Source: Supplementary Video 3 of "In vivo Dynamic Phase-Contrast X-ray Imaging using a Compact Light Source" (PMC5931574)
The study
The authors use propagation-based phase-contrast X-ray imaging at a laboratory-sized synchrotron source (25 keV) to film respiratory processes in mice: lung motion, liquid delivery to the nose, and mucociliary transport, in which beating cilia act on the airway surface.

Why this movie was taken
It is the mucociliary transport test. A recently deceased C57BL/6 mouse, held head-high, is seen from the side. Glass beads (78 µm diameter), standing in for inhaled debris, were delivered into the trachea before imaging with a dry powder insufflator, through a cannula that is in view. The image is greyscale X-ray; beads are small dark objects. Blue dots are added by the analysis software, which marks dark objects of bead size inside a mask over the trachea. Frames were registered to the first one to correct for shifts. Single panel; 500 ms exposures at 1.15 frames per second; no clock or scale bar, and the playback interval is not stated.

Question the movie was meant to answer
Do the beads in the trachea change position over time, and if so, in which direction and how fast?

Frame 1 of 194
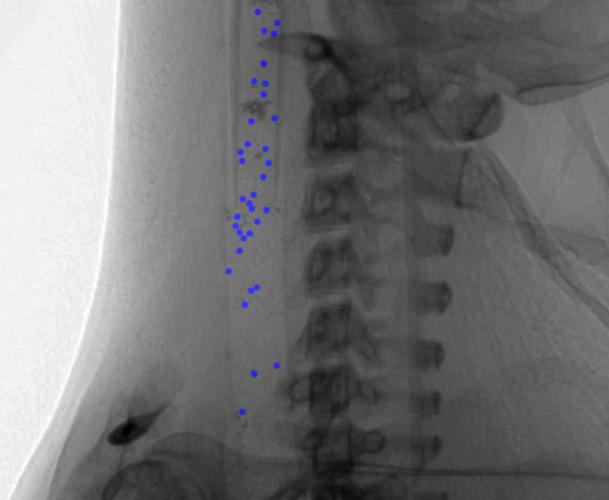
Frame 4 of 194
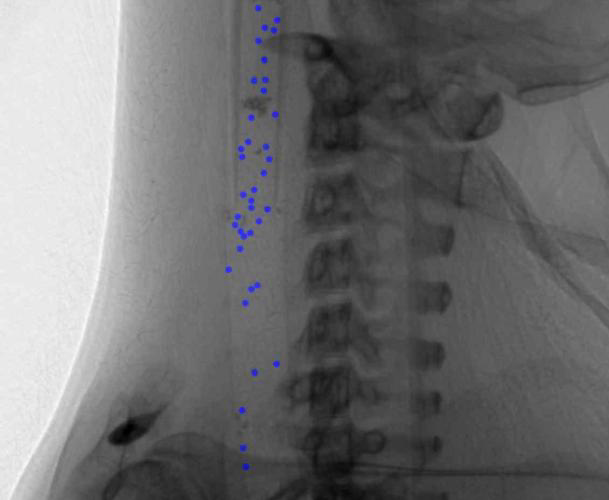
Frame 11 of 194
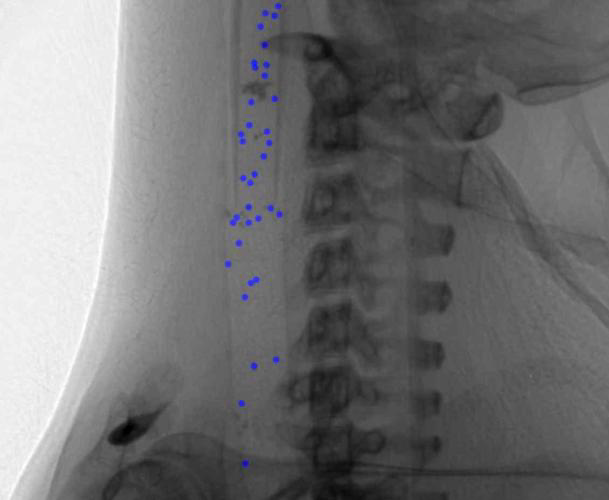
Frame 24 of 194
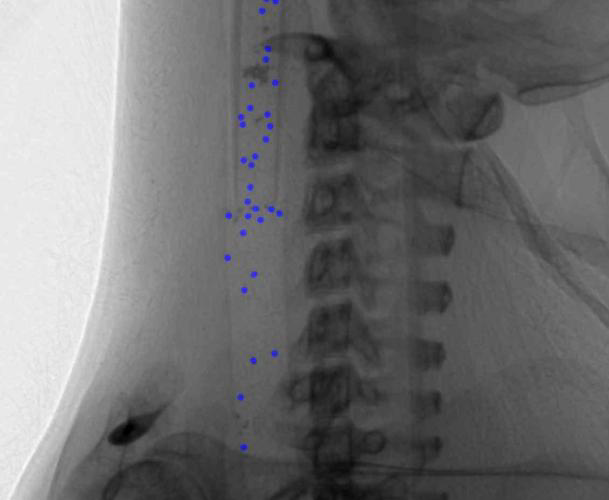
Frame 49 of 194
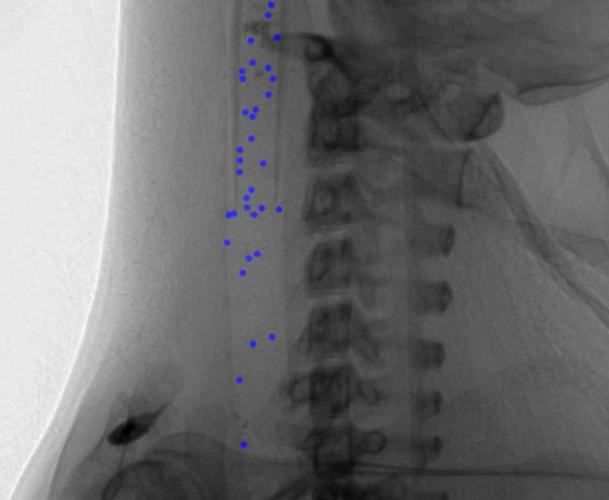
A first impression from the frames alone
The fastest bead transport is confined to the cannula outline, where there may be no ciliated surface. Seen: every bead that rises past the tip stays between the two cannula walls in projection for the whole movie. I see none travelling in the strip between the cannula and the front or spine-side tracheal wall. These beads move about 2.7 times faster than beads on the open trachea below. Established: a plastic bore has no cilia, and beads spread around the outside of a tube should often project near its edges. Inference: most upper beads are probably inside the bore, so a pushed mucus slug, capillary wicking or a pressure leak carries them, and their speed should not be read as a ciliary clearance rate. If cilia below are the engine, the epithelium would be pumping material up an inert tube.

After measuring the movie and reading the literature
Fastest "ciliary" beads travel inside the plastic tube
In a film meant to show hair-like cilia clearing beads from one dead mouse's windpipe, all 36 bead tracks above the tip of the plastic delivery tube stay within the outline of its bore, where there should be no cilia, and they move about 2.6 times faster than, and mostly in step with, the beads below.

The movie is offered as cilia sweeping beads up a mouse trachea. Above the cannula tip, the moving beads appear instead to be inside the plastic cannula. This is one animal in one projection; depth, cilia and pressure were not measured, so the location is a strong inference and the drive is open.

I linked 4460 dot positions. All 36 tracks above the tip, perhaps fewer separate beads, stay between the two dark cannula lines (|u| at most 0.87). Since the dots come from masked software, I searched raw pixels outside the lines: only 1-3 px specks at bead-level contrast, none forming a track, while injected beads were found in 1200 of 1200 frames. Right-edge beads shift outward as the bore widens, and others collect in a wall-to-wall row at the tip. One correction to the first reader: much of the strip is probably plastic wall and the free gap is about one bead wide, so the empty strip alone is weaker evidence than it looked.

Bore beads move at 1.61 mm/min median against 0.59 below. At matched times 32 of 32 bore tracks run at 2.35-3.33 times the lower median, and 10 of 10 lower tracks at 0.85-1.39 times. The step is at the tip. Regional speeds rise and fall together, r = 0.97, while stuck beads do not; per bead, 17 of 17 bore tracks and 7 of 8 lower ones follow, and one does not. Without a clock, uneven frame intervals could add to shared bursts.

Uniform speed across the bore and lack of sinking favour a cohesive carrier. Whether it is a wall layer or plug is unsettled: speed falls with bore width by an exponent of -0.77 to -1.40, favouring a layer, but the tip step is nearer the area ratio and absorption shows no clear air in the bore, favouring a plug. Cilia pushing from below, or pressure or leak, remain about equally likely drives.

The paper labels the cannula and crops its example to open trachea, but pools velocities to 3 mm/min as mucus-layer motion. In my tracks 470 of 472 windows above 2 mm/min are in the bore, so the fast part of that plot probably comes from the tube. Such speeds are not too fast for mouse tracheal cilia (3.28 mm/min, PMC8959816), so the argument rests on location. The open-trachea motion toward the larynx stands.

The other movies have no tracheal beads. Needed: two-angle imaging, cannula withdrawn, its upper end sealed, cilia inhibited.

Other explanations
Location rival: beads on tracheal lining or mucus outside the cannula, ordinary ciliary transport (about 6%). For: the paper calls it mucociliary and the gap is narrow. Against: 0 of 36 tracks beyond |u|=0.87, taper-following, step at the tip.
Carrier rival: full plug of mucus or liquid (about 45%). For: the step is near the area ratio; no lateral gradient; no air signal in the upper bore. Against: exponent in the taper nearer -1 than -2 in every version tried (-0.77 to -1.40), assuming a round taper.
Drive A: pressure, leak or wicking moves everything, trachea included (about 45%). For: shared bursts over several mm. Against: no direct sign; gas shear (-3) is disfavoured in the bore.
Drive B: cilia below push a coherent layer into the tube (about 45%). For: direction; paper states transport continues at least an hour after death. Against: synchrony needs a continuous layer, and 1 of 8 lower beads does not follow.
Timing: uneven frame intervals could add to the shared bursts (no clock), but not to location, ratio or step.
Registration or mask artefact (under 2%): drift at most 1.1 px, stuck beads uncorrelated, raw search and injection control.

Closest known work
Nearest opened: PMC8959816 (passages read): freshly killed C57BL/6 mice, no tube; 3.28 mm/min on the ventral tracheal wall, particles as discrete patches or streams. Same: post-mortem mouse tracheal transport. Different: here the faster beads are in a tube, and beads move mostly in lockstep. It also shows that 2-3 mm/min is not too fast for cilia, so speed alone proves nothing here.
PMC5931574 (source, passages read): same data, not split by cannula.
PMC6927518 (passages read): same group's methods; 20 Ga cannulas as mouse airway tubes, seal may be imperfect; no bead motion in the bore in the passages read.
PMC6662859 (passages read): excised rat trachea, coated beads about 2 mm/min, uncoated about 0.
PMC5434541 (not opened, abstract only): excised large trachea.
PMC4797188 (not opened, abstract only): ventilator flow moves mucus in intubated pigs.
Left as new: measured confinement to the bore, the 2.6-fold step at the tip and the lockstep, and hence a likely non-ciliary part of a published velocity plot. That secretions enter airway tubes is established knowledge.

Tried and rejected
Mask hiding beads outside the lines: raw searches found only 1-3 px specks that do not form tracks; injection recovered 1200 of 1200. Drift or registration: rejected. Parabolic watery flow: no lateral gradient. Gas-shear scaling: disfavoured. Wall layer against plug: not settled; exponent varies with range and the tip step points the other way. X-ray absorption for air or liquid: model-dependent below the tip, against or inconclusive for air in the bore. Bore brightness over time for a moving front: confounded by dots and dense beads. Following beads through the tip: only 2 linked crossings, not secure.

